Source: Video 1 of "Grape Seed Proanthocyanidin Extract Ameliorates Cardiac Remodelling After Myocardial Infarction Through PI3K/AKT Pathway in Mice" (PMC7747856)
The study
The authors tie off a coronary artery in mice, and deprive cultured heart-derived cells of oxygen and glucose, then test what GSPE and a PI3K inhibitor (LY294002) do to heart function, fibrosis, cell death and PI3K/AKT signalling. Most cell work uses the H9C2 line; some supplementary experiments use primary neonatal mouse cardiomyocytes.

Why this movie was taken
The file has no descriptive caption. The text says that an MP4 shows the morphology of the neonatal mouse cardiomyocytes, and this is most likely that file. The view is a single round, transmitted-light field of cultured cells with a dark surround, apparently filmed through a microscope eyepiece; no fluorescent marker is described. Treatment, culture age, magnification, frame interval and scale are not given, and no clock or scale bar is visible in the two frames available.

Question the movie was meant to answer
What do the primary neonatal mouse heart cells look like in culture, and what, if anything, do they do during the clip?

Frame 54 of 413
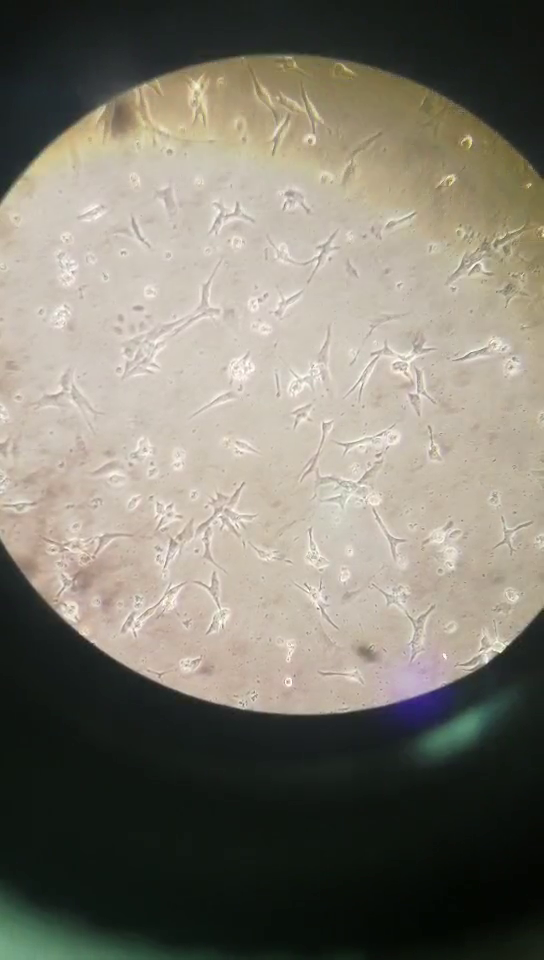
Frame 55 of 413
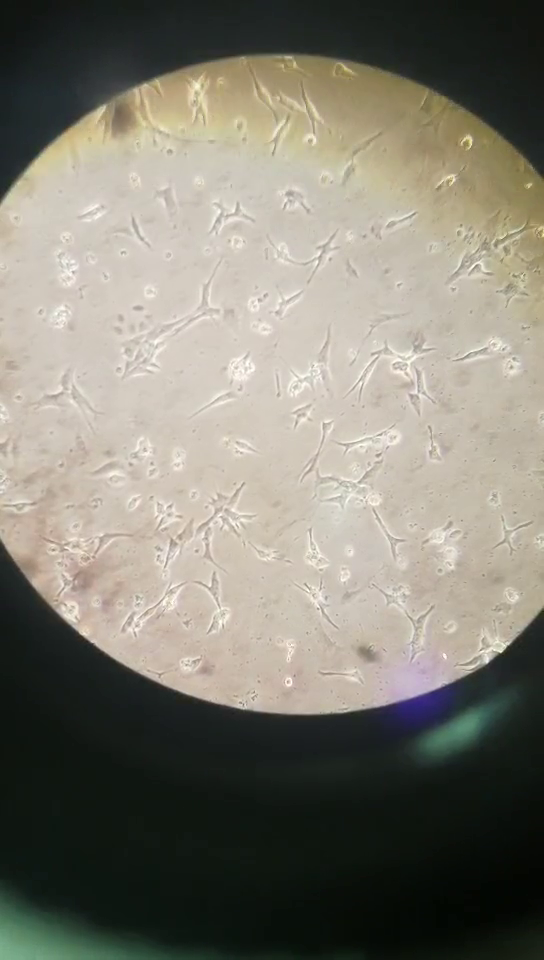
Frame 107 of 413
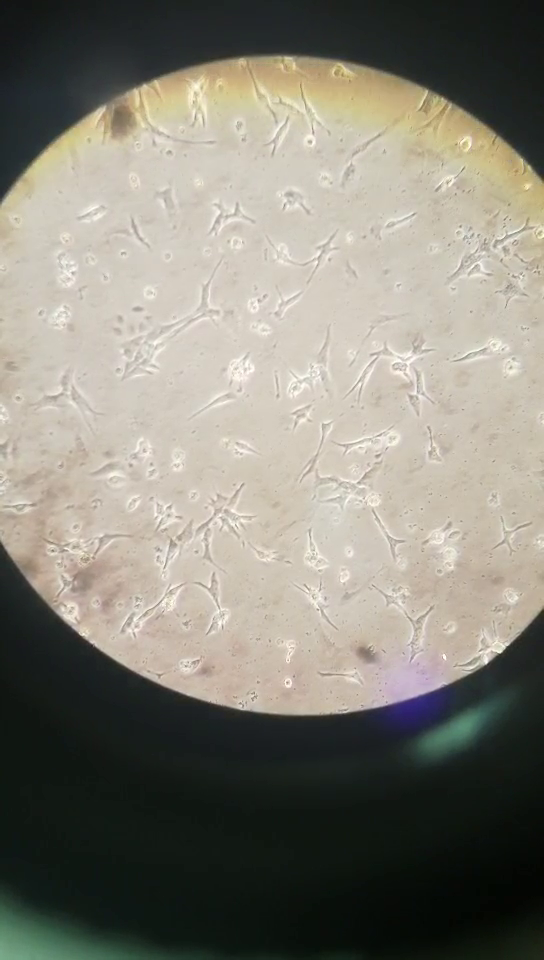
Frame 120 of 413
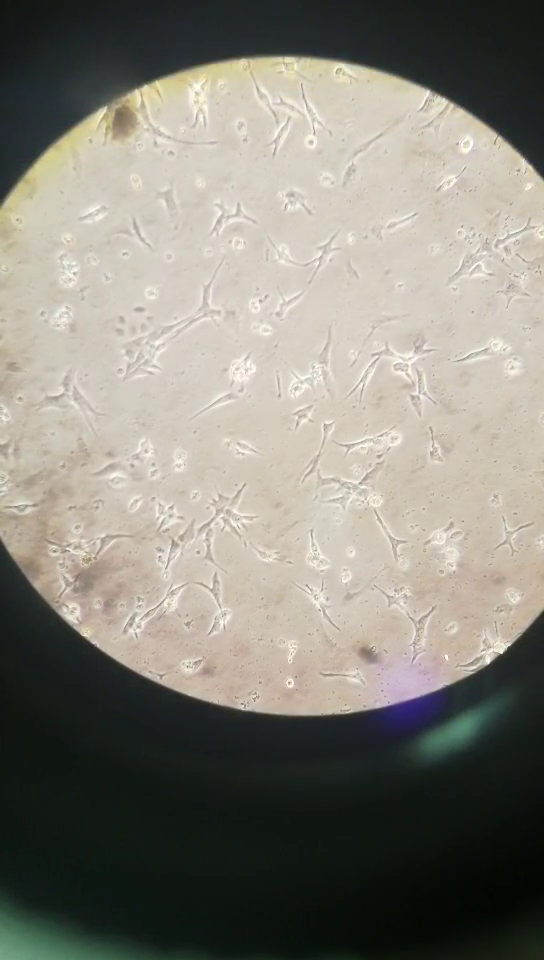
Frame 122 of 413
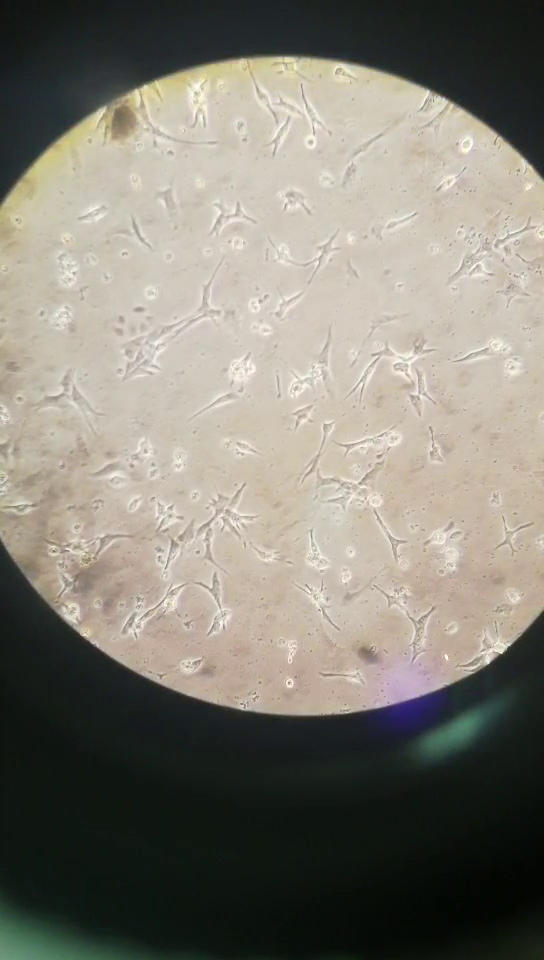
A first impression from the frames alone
The slow foot may be answering the fast foot at about 1 beat in 5 or 6. The notes treat the two feet of the arch as separately paced. Setting their beat times side by side suggests something else. All four recorded contractions of the longer foot (about 45, 162, 269, 361) come 2 to 7 frames after a contraction of the compact foot (about 41, 160, 262, 355), and the gaps between them span 6, 5 and 5 compact-foot cycles. Two unrelated oscillators should show scattered phases. A weak link along the arch that usually fails and sometimes passes an impulse would give this pattern, much like high-grade conduction block in tissue; a thin process driving a larger cell mass supplies too little current and can fail in this way. The repeated pull could also occasionally trigger the other foot by stretch. The beat times come from the movie; the link is inference. With only four events, and allowing any preferred phase, chance could give this much clustering roughly one time in ten. The lag also varies, so this is a hypothesis and not a result.

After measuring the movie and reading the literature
Two neighbouring heart cells probably beat independently
All four beats of one slow mouse heart cell came soon after a beat of its faster neighbour, but four beats are too few to show a link, and the bridge thought to join the two cells shows a gap.

The first reader proposed that two beating heart cells at the feet of an arch are weakly joined, the fast one setting off the slow one about once in five or six beats. The timing was read correctly. The link is not supported, though it cannot be excluded: there is no calcium or voltage signal, no cutting experiment, no second movie and only four slow beats.

After drift removal the compact foot beats about every 19.7 frames, with 19 beats scored. The longer foot contracts four times, and 4 of 4 contractions follow a compact-foot beat, by 3.7 to 7.9 frames. The other 15 compact-foot beats draw no visible twitch.

Is that more than chance? Tests allowing any preferred phase give p of 0.064 to 0.083, as does a null with the slow cell's own rate. A circular shift gives 0.027, and windows chosen after the fact give 0.042 and 0.009; these count against my reading. A strictly regular clock gives 0.20 to 0.31. Among 24 pair tests in this field, this pair ranks third, so a value near 0.06 is unremarkable. A third beater nearby shows no preferred phase relative to the compact foot.

The arch itself has a gap. Two processes taper to tips a few pixels apart, and the contrast between them equals blank ground. A thread below the resolution of this eyepiece recording remains possible.

Mechanical transmission is not seen either. On the 15 beats without a response, the compact foot moves 0.57 px and the opposite tip 0.01 to 0.02 px. This is weaker than it sounds, because the near tip itself moves only about 0.11 px, at the edge of the null. The compact foot shows no reset around the slow beats, but with three or four intervals that test has little power, and one-way triggering would not need a reset.

The lags would be roughly 120 to 260 ms if the film ran at 30 frames per second, which is unknown. Heart cells joined through one or two fibroblasts show 0.7 to 11 ms.

The simplest account is two separate spontaneous beaters, at about 0.80. That is inferred; the beat times and the gap are seen. Isolated mouse primary heart cells are known to beat at intervals from 0.12 to 5.3 s, so different neighbouring rhythms are ordinary. The source paper offers the movie only as morphology and describes no cell beating in the text or figures examined. Minutes of calcium imaging, with a cut at the apex, would decide it.

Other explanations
(a) Intermittent conduction over an unseen thin contact, 4 of 19 beats passing. For: 4 of 4 left beats follow a right beat; counts 6, 5, 5; p = 0.027 in one null. Against: background-level contrast at the apex and no twitch on 15 of 19 beats (the latter is also what full block predicts, so it is neutral for conduction). Lags would be about 120-260 ms if filmed at 30 frames/s (rate unknown), against 0.7-6 ms through one fibroblast and about 11 ms through two. About 0.09.
(b) Stretch trigger through the arch. Against: the right tip moves only about 0.11 px, borderline, and the left tip 0.01-0.02. About 0.03.
(c) Coupling through the dish or medium, or a common input. For: needs no bridge. Against: a third beater nearby has no phase preference for the right foot (N = 10, vector strength 0.09, p = 0.92). One control cell does not exclude it. About 0.06.
(d) Camera or registration artefact. Rejected for the beats themselves: local, with distinct time courses, and well above shuffled nulls. About 0.02.

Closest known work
Nearest, PMC8178324 (opened in part): video of dispersed mouse primary cardiomyocytes; isolated single cells have mean beat intervals from 0.12 to 5.3 s. Same: separate cells with widely different rhythms read from image motion. Differs: the passages read do not test phase between two nearly touching single cells. What is left as new here is only a four-event phase cluster in one pair, which is not established.
PMC3123623 (opened in part): cardiomyocytes linked by one or two fibroblasts; delays 0.7-6 ms and about 11 ms, synchrony sometimes lost for under 30 beats and regained. Same: weak cellular bridge. Differs: contact set up by design and electrical recording.
PMC5797104 (not opened; abstract opening only): theory of mechanical entrainment with a bursting regime.
PMC4585316 (not opened; abstract opening only): slow conduction in mixed cultured strands.

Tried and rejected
Whole-patch tracking showed the slow foot clearly but blurred the compact foot, so local PCA was used. The kurtosis map mostly showed the moving shadow edge. Right-limb motion on left beats (0.28 px, null 0.16) was not taken as coupling: left beats fall near right beats, and control debris and a control cell also exceeded their nulls in that left-triggered test (0.23 against 0.10; 0.11 against 0.07), so its null is not clean. The p = 0.022 pair uses a low-skew region, possibly shading. A compact-foot beat near frame 20 could not be scored. First triggered average used 13 right beats; repeated with all 15 that had no left beat, which left the right tip's motion borderline.

